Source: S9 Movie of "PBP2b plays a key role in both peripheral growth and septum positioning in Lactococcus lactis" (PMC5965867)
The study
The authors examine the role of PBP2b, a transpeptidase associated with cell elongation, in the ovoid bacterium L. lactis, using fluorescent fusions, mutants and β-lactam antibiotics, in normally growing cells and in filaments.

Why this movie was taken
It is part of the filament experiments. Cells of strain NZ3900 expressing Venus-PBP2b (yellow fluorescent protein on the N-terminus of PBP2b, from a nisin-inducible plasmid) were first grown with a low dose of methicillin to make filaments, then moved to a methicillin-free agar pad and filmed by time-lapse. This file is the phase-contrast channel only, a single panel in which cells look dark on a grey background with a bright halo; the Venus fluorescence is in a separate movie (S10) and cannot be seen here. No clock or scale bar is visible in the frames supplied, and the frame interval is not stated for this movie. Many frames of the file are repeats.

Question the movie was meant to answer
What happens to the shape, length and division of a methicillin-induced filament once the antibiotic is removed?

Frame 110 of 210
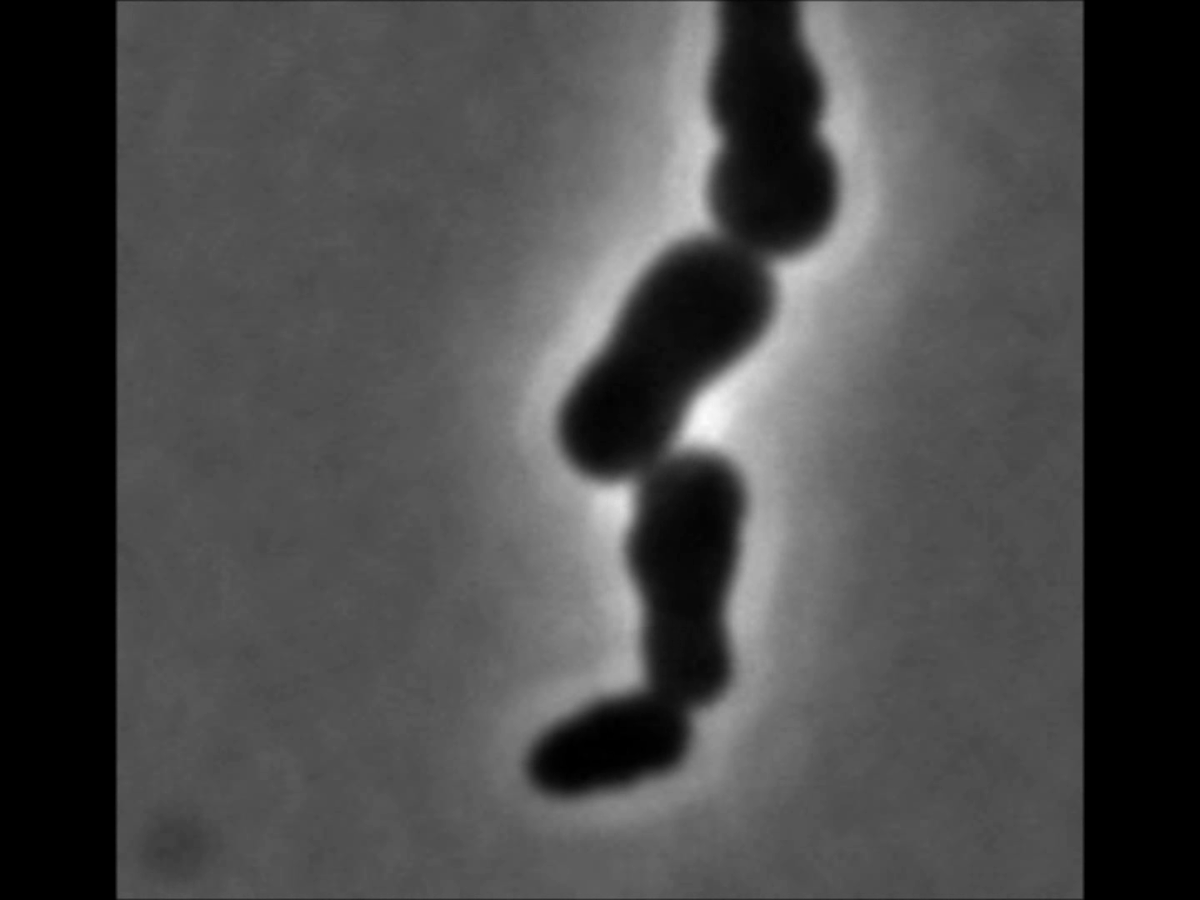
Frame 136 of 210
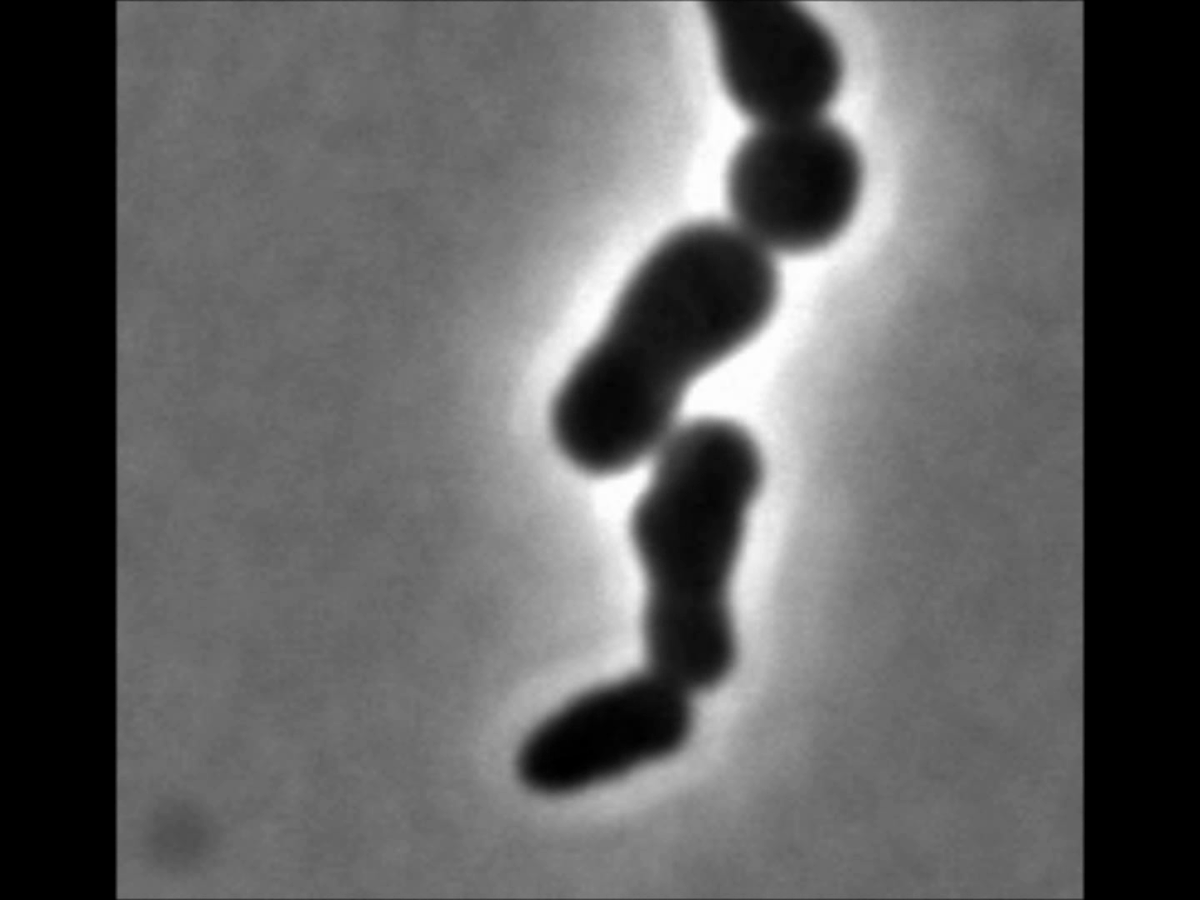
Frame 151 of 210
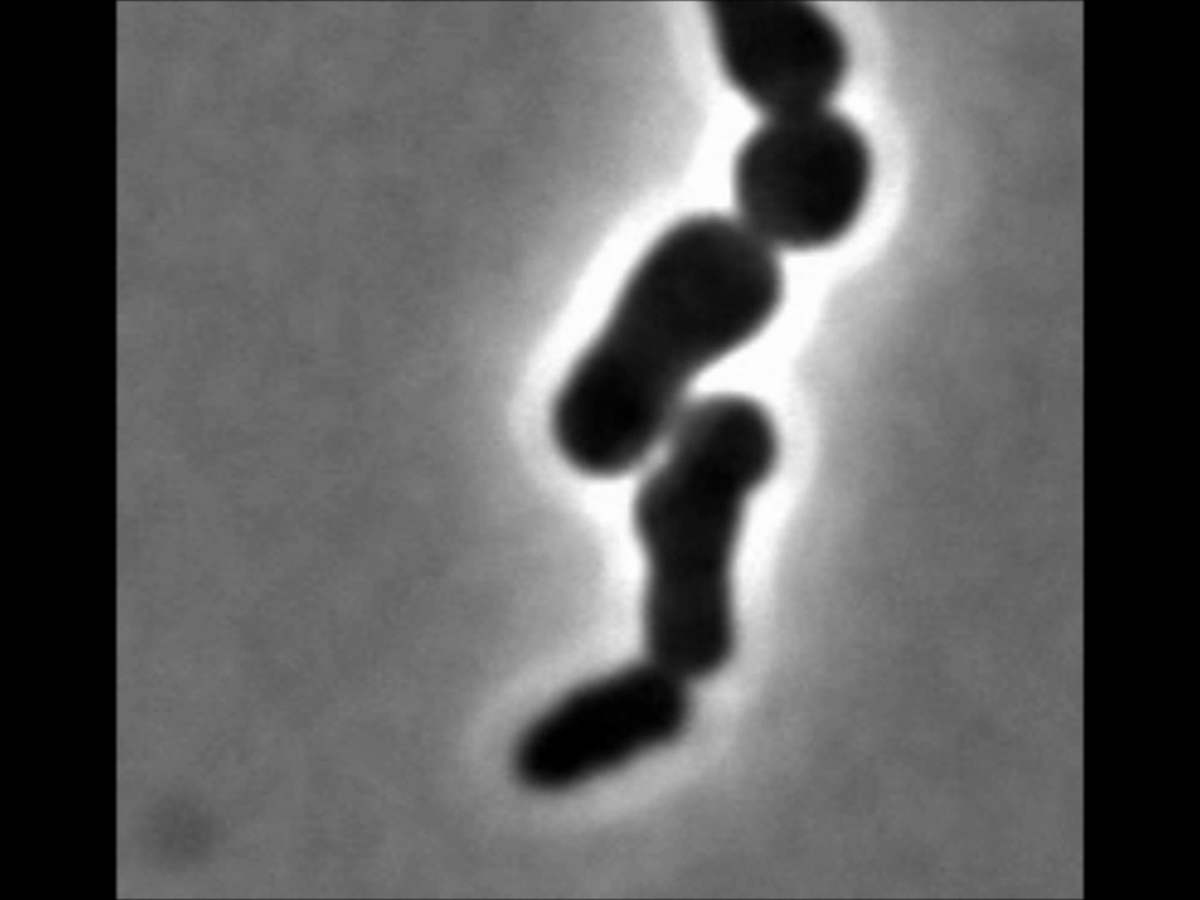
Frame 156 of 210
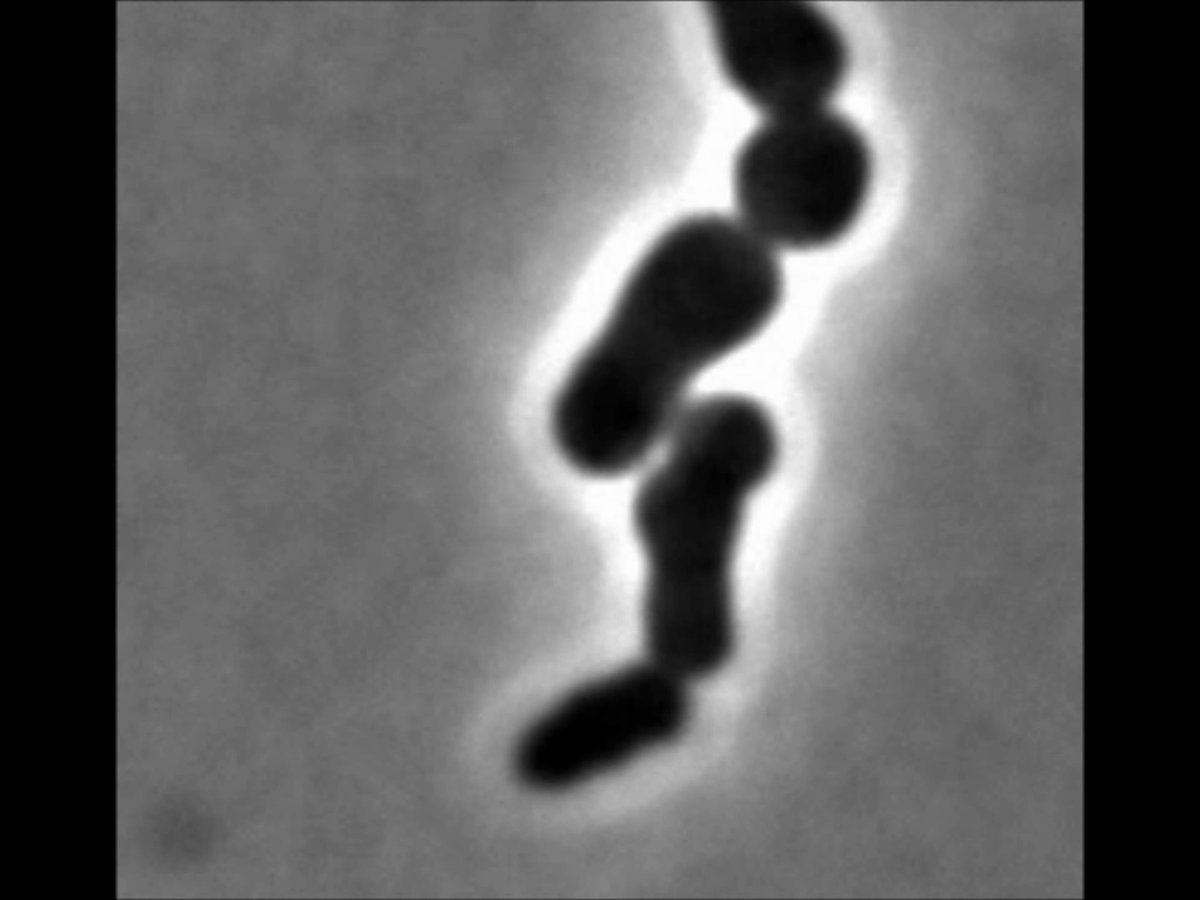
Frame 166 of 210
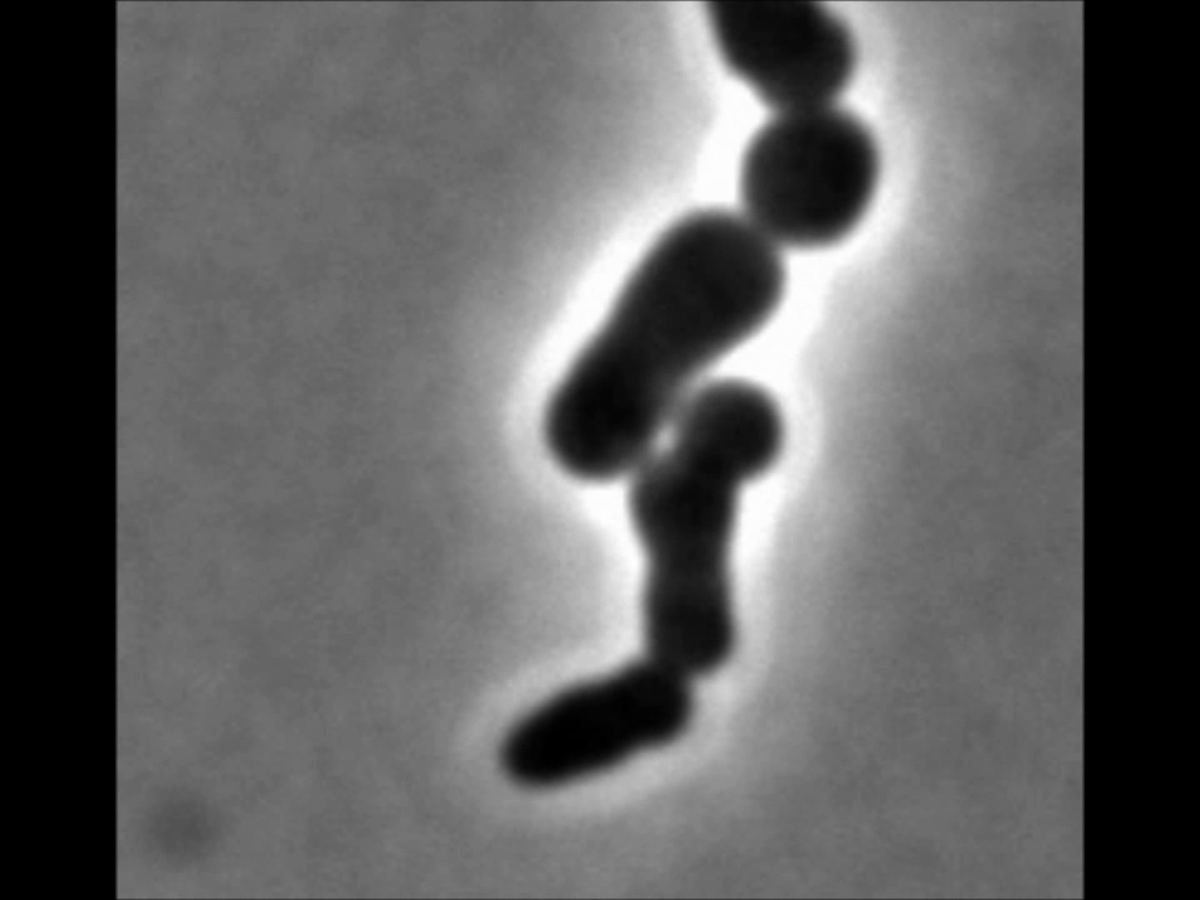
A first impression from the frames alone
Every late round cell is cut from the pole facing the filament's middle, in a mirror-like order running outward. Seen: the swollen segment rounds off its lower lobe (110-136) and the lower unit its upper lobe (151-166). The tip rounds off its hinge-side lobe, and the cut-off upper cell its lower lobe, in the same steps (181-196). In all four the round body lies at the inner, midlength-facing pole and the longer sister lies outward. Notes treat these as separate off-centre divisions; together they look like mirror-symmetric placement around the never-closing midlength waist. Inference: the inner poles were the newest ends, so the next site may be set close to a new pole, either by closely spaced rings laid down under methicillin or by faster growth on the old-pole side. With n = 1 filament and an incompletely seen upper cell, chance remains possible.

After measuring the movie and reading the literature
Round cells facing the middle: no general rule
In one recovering Lactococcus filament the four late round cells do lie on the middle-facing side, but in two sister movies the first pinch lies toward the outer end in 3 of 7 segments, toward the inner end in 2 and at the middle in 2, so the pattern does not look like a rule.

What cannot be settled comes first. These movies contain no test of cause: nothing in them says why one division site closes and another does not. The proposed rule can be tested for repetition, and it came out against the rule.

The first reader saw that, as a methicillin-made Lactococcus filament recovers, its late round bodies lie at the end of each segment facing the filament's middle. That is so for 4 of 4 bodies in this one filament. The images are 10 minutes apart, and the necks appear at about 60, 70, 90 and 120 minutes. The lower unit's inner neck, at 0.27 of its length, is clearly off-centre.

The pattern is weaker than it looks. The top unit and the tip have only one new pole, and it must face inward. The fourth body is cropped and descends from the first one's sister, so its order is forced. Only the lower unit offers a choice, and there the first neck is at the outer end (0.69 at 40 minutes); the inner neck appears later but closes sooner.

In the sister movies I profiled seven units in three filaments. The first neck lies outward in 3, inward in 2 and near the middle in 2. Two of the outward units cut nearer their old pole, against an exclusive new-pole rule. Seven units with hand-set ends show that the rule is not general; they do not give a frequency. Those filaments carry FtsZ-Venus, not Venus-PBP2b.

The fluorescence movie of this filament suggests where the sites are. Over eight images, PBP2b peaks occur above and below the upper septum in 6 and 8 images, and above and below the lower one in 8 and 7; off-cell controls gave none. The outer sites become the necks of two round bodies; those inside the swollen middle segment do not constrict by 100 minutes. Against this reading, the windows were set after seeing the data, chance placement would fill them in 22-44% of images, the spacing round the upper septum is unequal, registration drifts by up to 28 pixels, and one middle-segment site is mainly a single-edge focus. That the swollen segment is slow because of its shape is inference.

The source paper already describes symmetric secondary rings beside each constricting septum, plots such PBP2b foci for this filament (S8 Fig) and draws a centre-first hierarchy. It also shows incomplete septa and multiple rings in methicillin filaments. Sites leaving both sides of a septum are known in pneumococcus. What is left as new is one filament's late round cells and one segment's unclosed sites, too little to build on.

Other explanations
1. General inner-pole rule. For: 4 of 4 bodies here; S7 top unit (first 0.42, later a second neck at 0.25) and S7 second filament's upper unit (0.40-0.42). Against: outward first necks in S5 right middle (0.66), S5 right tip (0.66-0.67) and S7 second filament's lower unit (0.65-0.72); two central (S5 left middle 0.50-0.54, S7 bottom 0.51); and the lower unit of S9 itself (0.69 first). About 5%.

2. Exclusive rule that the next site is set close to the newest pole. For: PBP2b peaks 55-125 px from A and B; S7 top's second neck. Against: 2 of the 3 outward units (S5 right tip, S7 lower) cut first nearer their OLD pole. About 10%; a tendency of this kind is the paper's lateral-ring model.

3. Faster old-pole-side growth turns a central site off-centre. For: body 1's inner half stays about 115-140 px long. Against: the lower unit's neck is at about 0.27 when first seen and stays. May contribute to body 1, about 25%; not measurable after cropping.

4. Chance and geometry alone, without symmetric marked sites. For: two units have one new pole and body 4 depends on body 1. Against: peaks on both sides of A and B. About 20%.

5. Imaging artefact (crop, focus, brightness step at frame 136). Limits body 4; necks 1-3 narrow over several images. Under 5%.

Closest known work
PMC5965867 (source; opened) is the nearest: same filament, symmetric secondary sites beside each septum, centre-first hierarchy. Differs: stops at 50 min in its figures and does not score late daughters. Left as new: only the description of late round cells and marked but unclosed sites in one segment.

PMC6386697 (opened at passages): in S. pneumoniae nascent FtsZ rings move out on both sides of the mature septum, asynchronously. Same site logic; no filaments.

PMC5061873 (opened at passages): E. coli filaments reuse retained septation sites when FtsZ returns. Different species; inner/outer polarity not addressed in passages read.

PMC9839882 (not opened; search result only): asymmetric division under antibiotics in plasmid-free cells.

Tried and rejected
My first count in S5/S7 (4 outward, 1 inward, 1 middle) was narrowed: profiling earlier images showed the S5 left middle unit's first neck is central (0.50-0.54), with the outward one (0.65) later but deeper, and adding the S7 second filament's upper unit added an inward case. Whole-cell registration of S10 put early rings about 65 px off the necks and was replaced by a fixed shift checked on A and B (within 5 px at 0-20 min). The final S9 axis misrouted through a touching cell; its middle-unit widths are not used. Not scored: S5 left tip (leaves frame), S7 first filament's middle unit (spans midlength, so inner/outer is undefined). End points in S5/S7 were set by hand. Normal-growth movies S1-S4 were not opened.

